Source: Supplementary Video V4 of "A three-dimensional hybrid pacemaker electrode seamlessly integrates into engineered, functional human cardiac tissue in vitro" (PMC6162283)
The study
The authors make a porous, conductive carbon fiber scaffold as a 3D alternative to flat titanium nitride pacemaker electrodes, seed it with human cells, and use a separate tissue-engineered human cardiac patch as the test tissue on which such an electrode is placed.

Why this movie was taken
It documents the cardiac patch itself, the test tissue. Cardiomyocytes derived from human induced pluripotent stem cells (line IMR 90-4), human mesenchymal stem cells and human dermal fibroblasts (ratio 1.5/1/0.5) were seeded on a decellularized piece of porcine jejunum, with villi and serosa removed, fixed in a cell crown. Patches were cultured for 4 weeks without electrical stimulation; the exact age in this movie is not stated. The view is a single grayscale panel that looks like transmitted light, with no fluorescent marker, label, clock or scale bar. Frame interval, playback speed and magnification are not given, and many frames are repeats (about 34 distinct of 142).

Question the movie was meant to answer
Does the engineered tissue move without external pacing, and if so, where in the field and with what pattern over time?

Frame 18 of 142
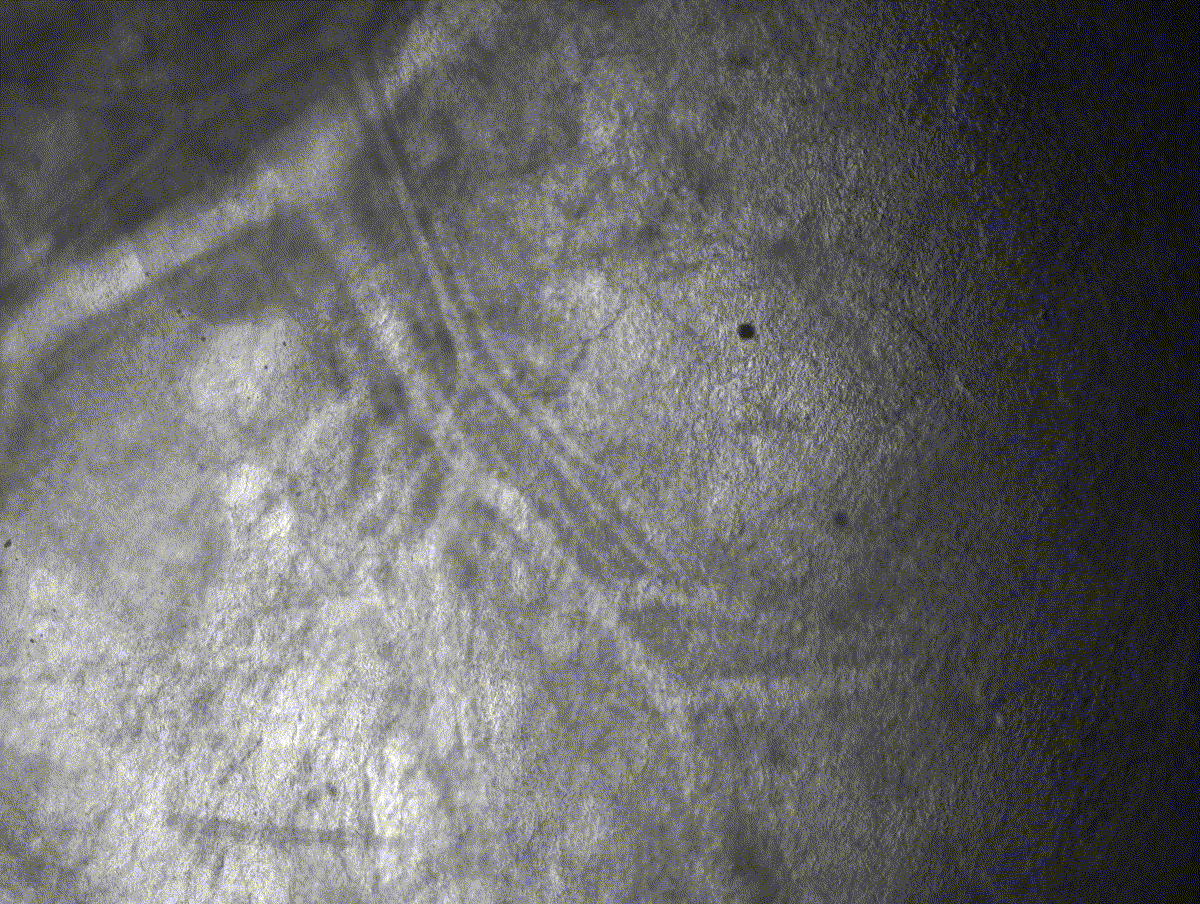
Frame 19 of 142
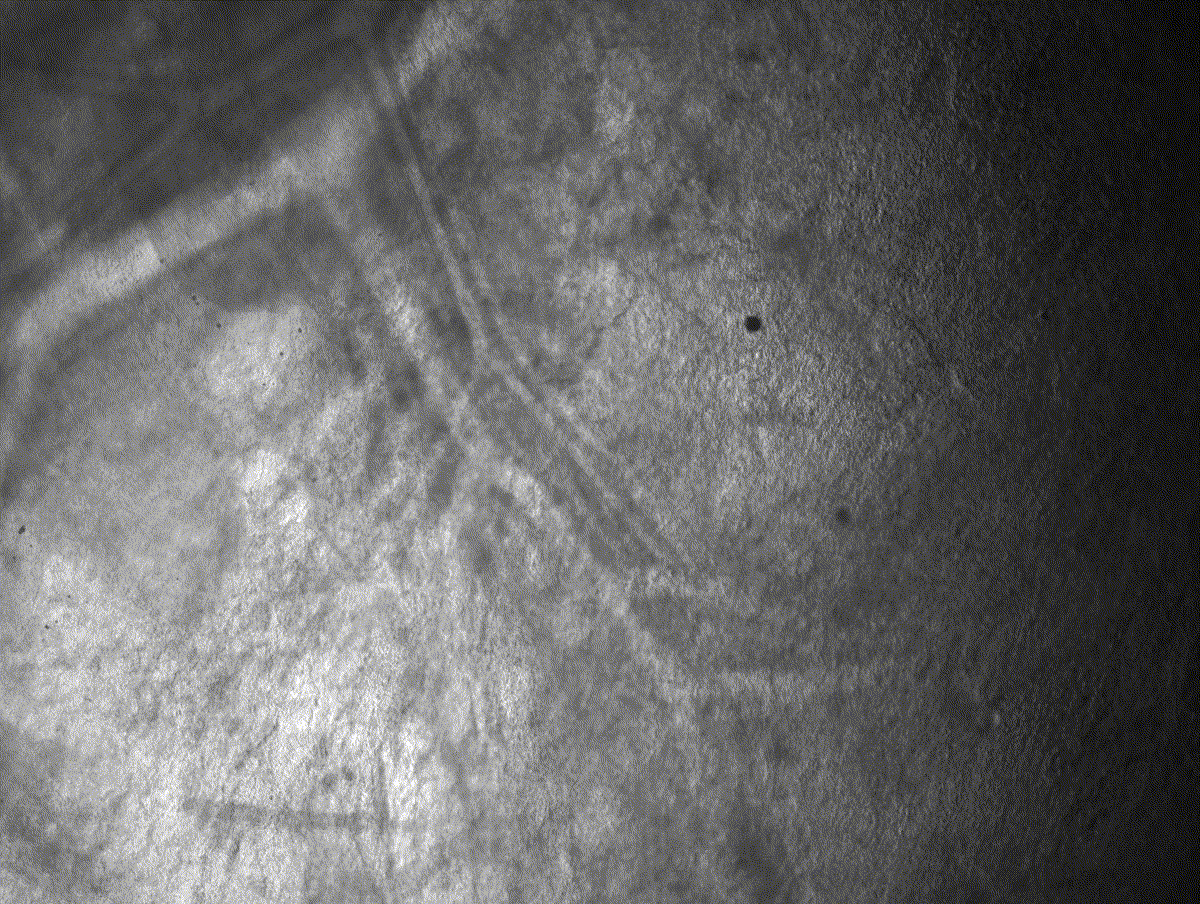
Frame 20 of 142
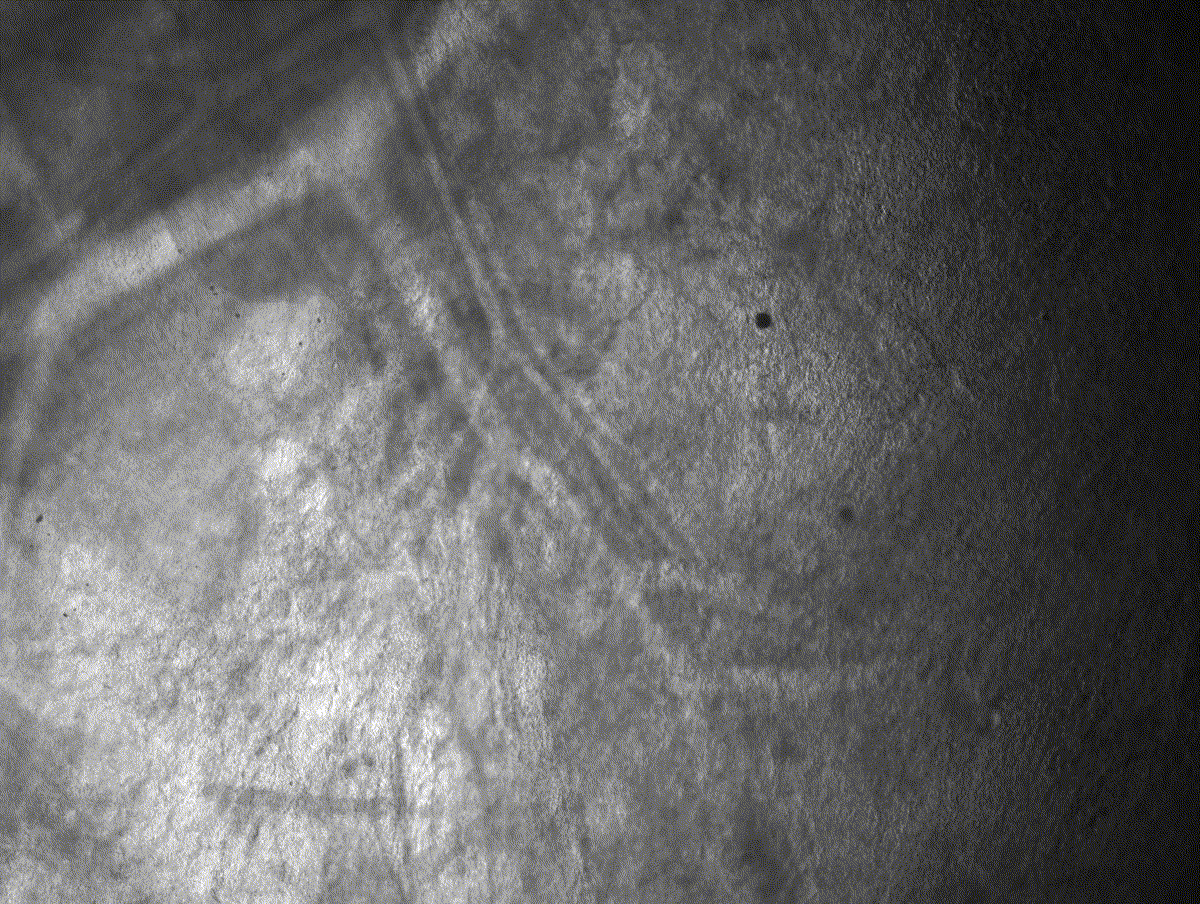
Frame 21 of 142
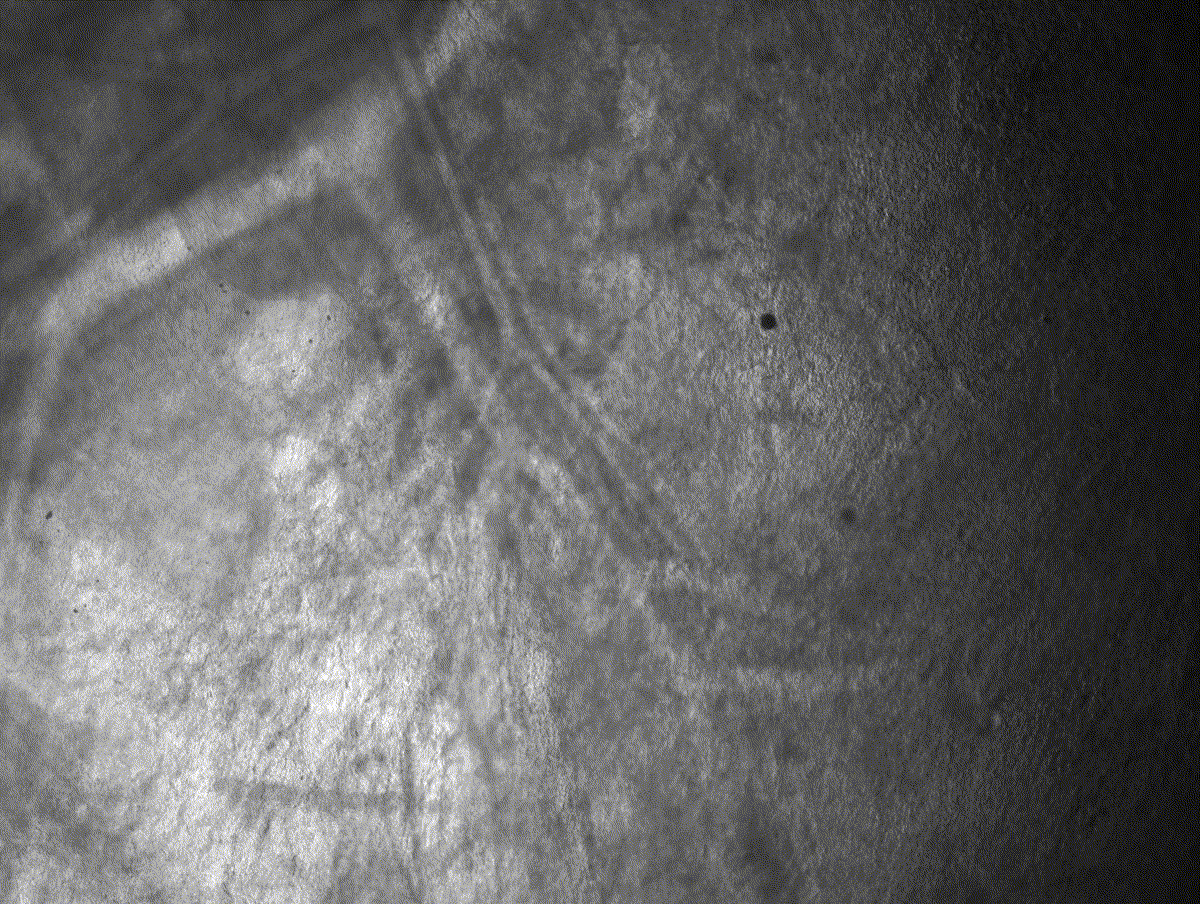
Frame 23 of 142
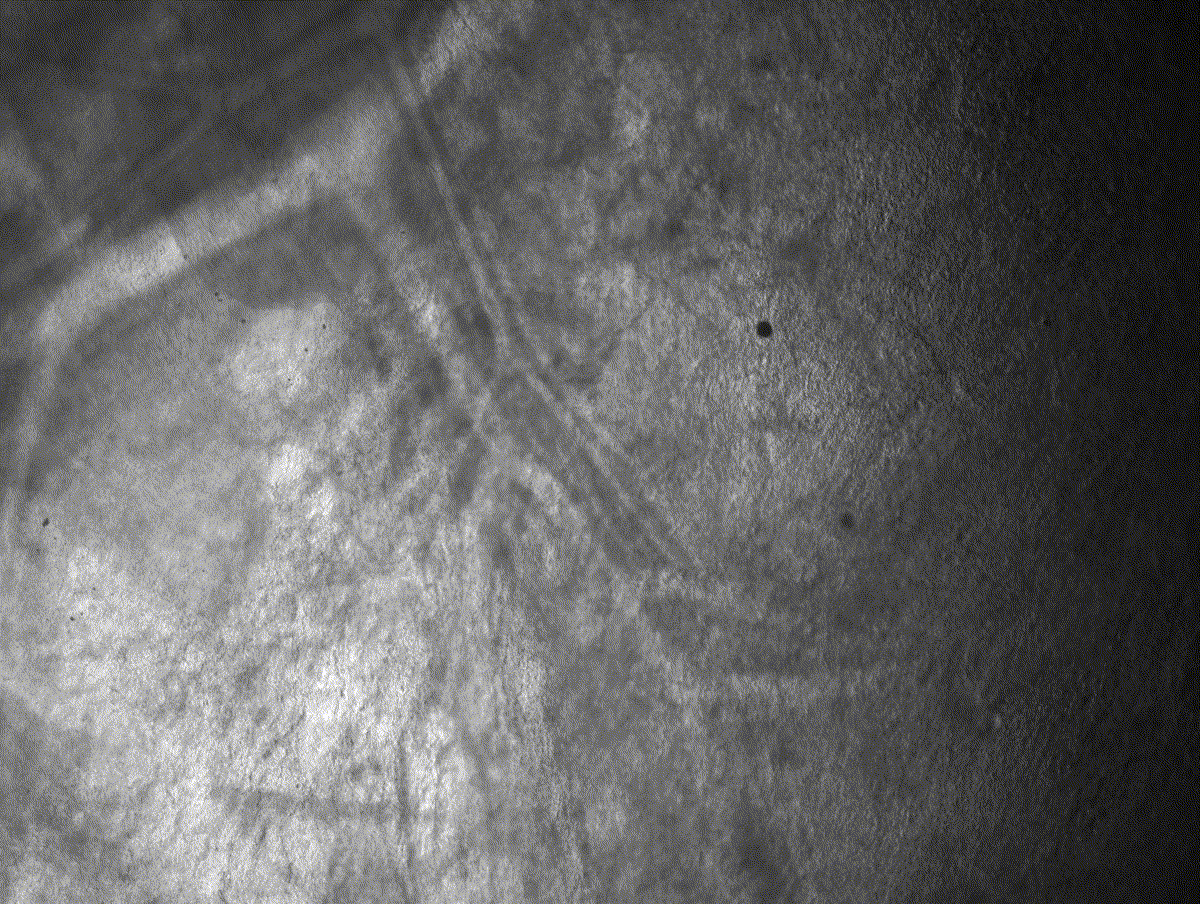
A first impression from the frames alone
Two components of the contraction are out of phase: pull toward the thick band leads pull toward the dark-spot side in both shortening and relaxation. Seen: landmarks return by a different path from the one they went out on, so each traces an open loop. By eye on the contact sheets, the dark spot makes most of its movement toward the thick band's straight part in the first large step (frame 19), when it has made only about a third of its movement away from the streaked side. By frame 24 the first component is back at or past rest, while about half of the second remains. The bright streaked landmarks loop in the same sense, and the second beat repeats it. The notes record a curved turnaround at the peak but not that the same component is early on both rise and fall. Inference: a component that is early at both ends looks more like a shifted activation time than like faster relaxation alone. Two differently oriented muscle regions or layers reached one after the other could cause it, so the loop may carry timing information that simple onset frames hide. A viscoelastic, unevenly anchored sheet driven by one synchronous source could also make loops.

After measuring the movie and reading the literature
Beating heart patch moves in loops
In this one film of a lab-grown human heart patch, every beat moves the tissue first upward and then sideways and returns it by a different path, because different parts of the sheet shorten and relax on different time courses, for a reason the film cannot settle.

What cannot be settled comes first. The cause of the loops needs voltage or calcium maps, or pacing from opposite edges, and neither exists. One available test partly favours a passive cause: shortening on the left is reproduced by low-pass filtering shortening on the right, with R2 of 0.975-0.988 over most positions. The evidence is one patch and five full beats.

The first reader saw the motion correctly. At frame 19 the dark spot has made 74% of its upward movement but 32% of its rightward movement; by frame 24 the upward part is over while 49% of the rightward part remains. Rightward movement lags upward on both rise and fall, more on the fall, in every beat at 90 of 90 measurable points; six points in the nearly still right edge could not be timed. Loop sense is constant at 96 of 96 points, 92 of them clockwise. A synthetic movie with one common time course gives almost no lag at two of three test sites and at most 0.22 frame, of opposite sign on the fall, at the third.

The inference of a shifted activation time is only partly supported. Averaged over rows, the contracting belt starts shortening within about 0.1 frame, yet half relaxation at x 555 comes 2.4 frames after x 825. That later relaxation holds in 8 of 8 rows, but a strict sequence across four positions holds in only 26 of 40 row-beats. A real early component exists: in 6 of 6 onsets the tissue first moves mainly upward with a slight vertical stretch before compressing, as if pulled from above the field. Local shortening axes turn only modestly, so crossed layers are not needed.

Seen, then, is that regions do not share one time course. Untested is why. Differences in active twitch duration (about 0.45) and passive viscoelastic response of an unevenly anchored sheet (about 0.40) are nearly level; pure activation delay is unlikely as main cause (about 0.08). Height change exists at some sites but not at others with clear loops.

The hybrid-electrode movie resolves no lag. The paper cites V4 only for spontaneous contraction; the passages and figures 1, 5, 6 and 7 plot no such motion, and supplementary images were not seen. The nearest paper, PMC7511828, already shows different spatial orders of contraction and relaxation and pacing-dependent direction in monolayers. What remains new is a measured loop in this kind of patch: a modest case of known mechanical dyssynchrony and a caution against reading such loops as conduction delay.

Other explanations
1. Passive: one nearly synchronous source in a viscoelastic, unevenly anchored sheet, about 0.40. For: the low-pass fit above; the second mode correlates -0.89 with the time derivative of the first. Against, weakly: the relaxation gradient lies inside a belt that itself shortens 8-14%, and vertical strain changes sign. Not excluded.
2. Pure activation delay, the first reader's preferred reading, as main cause: about 0.08. For: onset stretch in 6 of 6 beats; left fringe 0.2 frame late. Against: row-averaged onset differs by 0.1 frame or less in the belt while relaxation differs by 2.4; fall lag exceeds rise lag at 90 of 90 points; pure delay fits worse than low-pass at 5 of 5 positions (by 0.0004 only at x 735).
3. Two differently oriented layers at one place: about 0.04. Local shortening axis turns only about 5-20 degrees at most belt positions; brightfield cannot separate layers.
4. Out-of-plane motion as sole cause: about 0.02. For: texture sharpness falls reversibly by 8-13% at two of seven sites (x 600-690) and about 7% at a third. Against: nearly unchanged (within about 4%) at four of seven, where lags are clear.
5. Tracking, shutter or repeated frames: below 0.01.

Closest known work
Nearest: PMC7511828 (passages opened). hiPSC-cardiomyocyte monolayers with field potentials and motion vectors: under spontaneous beating, contraction and relaxation follow different spatial orders, and motion direction depends on pacing site. Left as new here: open loops measured in a thick co-culture patch on jejunum, with a larger lag on the fall than on the rise. No loops in the passages read.
PMC9299844 (passages opened): monolayers on rigid surfaces contract heterogeneously despite identical action potentials; absent on soft or detached sheets. Same: timing heterogeneity without electrical delay. Differs: multi-peaked profiles, substrate.
PMC10965069 (passages opened): full-field strain software for hiPSC microbundles, heterogeneous contraction; no loop in the passages read.
PMC10716988 (abstract only): early shortening then rebound stretch in dyssynchronous ventricles.

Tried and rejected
First tracking clipped at peak; redone with a moving window. Repeated frames, rolling shutter and tracker bias rejected. Out-of-plane motion rejected as sole cause. Claims withdrawn after a check: a strict right-to-left relaxation order (26 of 40 row-beats) and a clear preference for active over passive origin. Late stretch past rest, as a sign of regional tug-of-war, was sought and is below 0.05% within the belt to x 825, 0.15% at 915, 0.26% at 1005: too weak to support it. V3 as replicate: no resolvable lag.

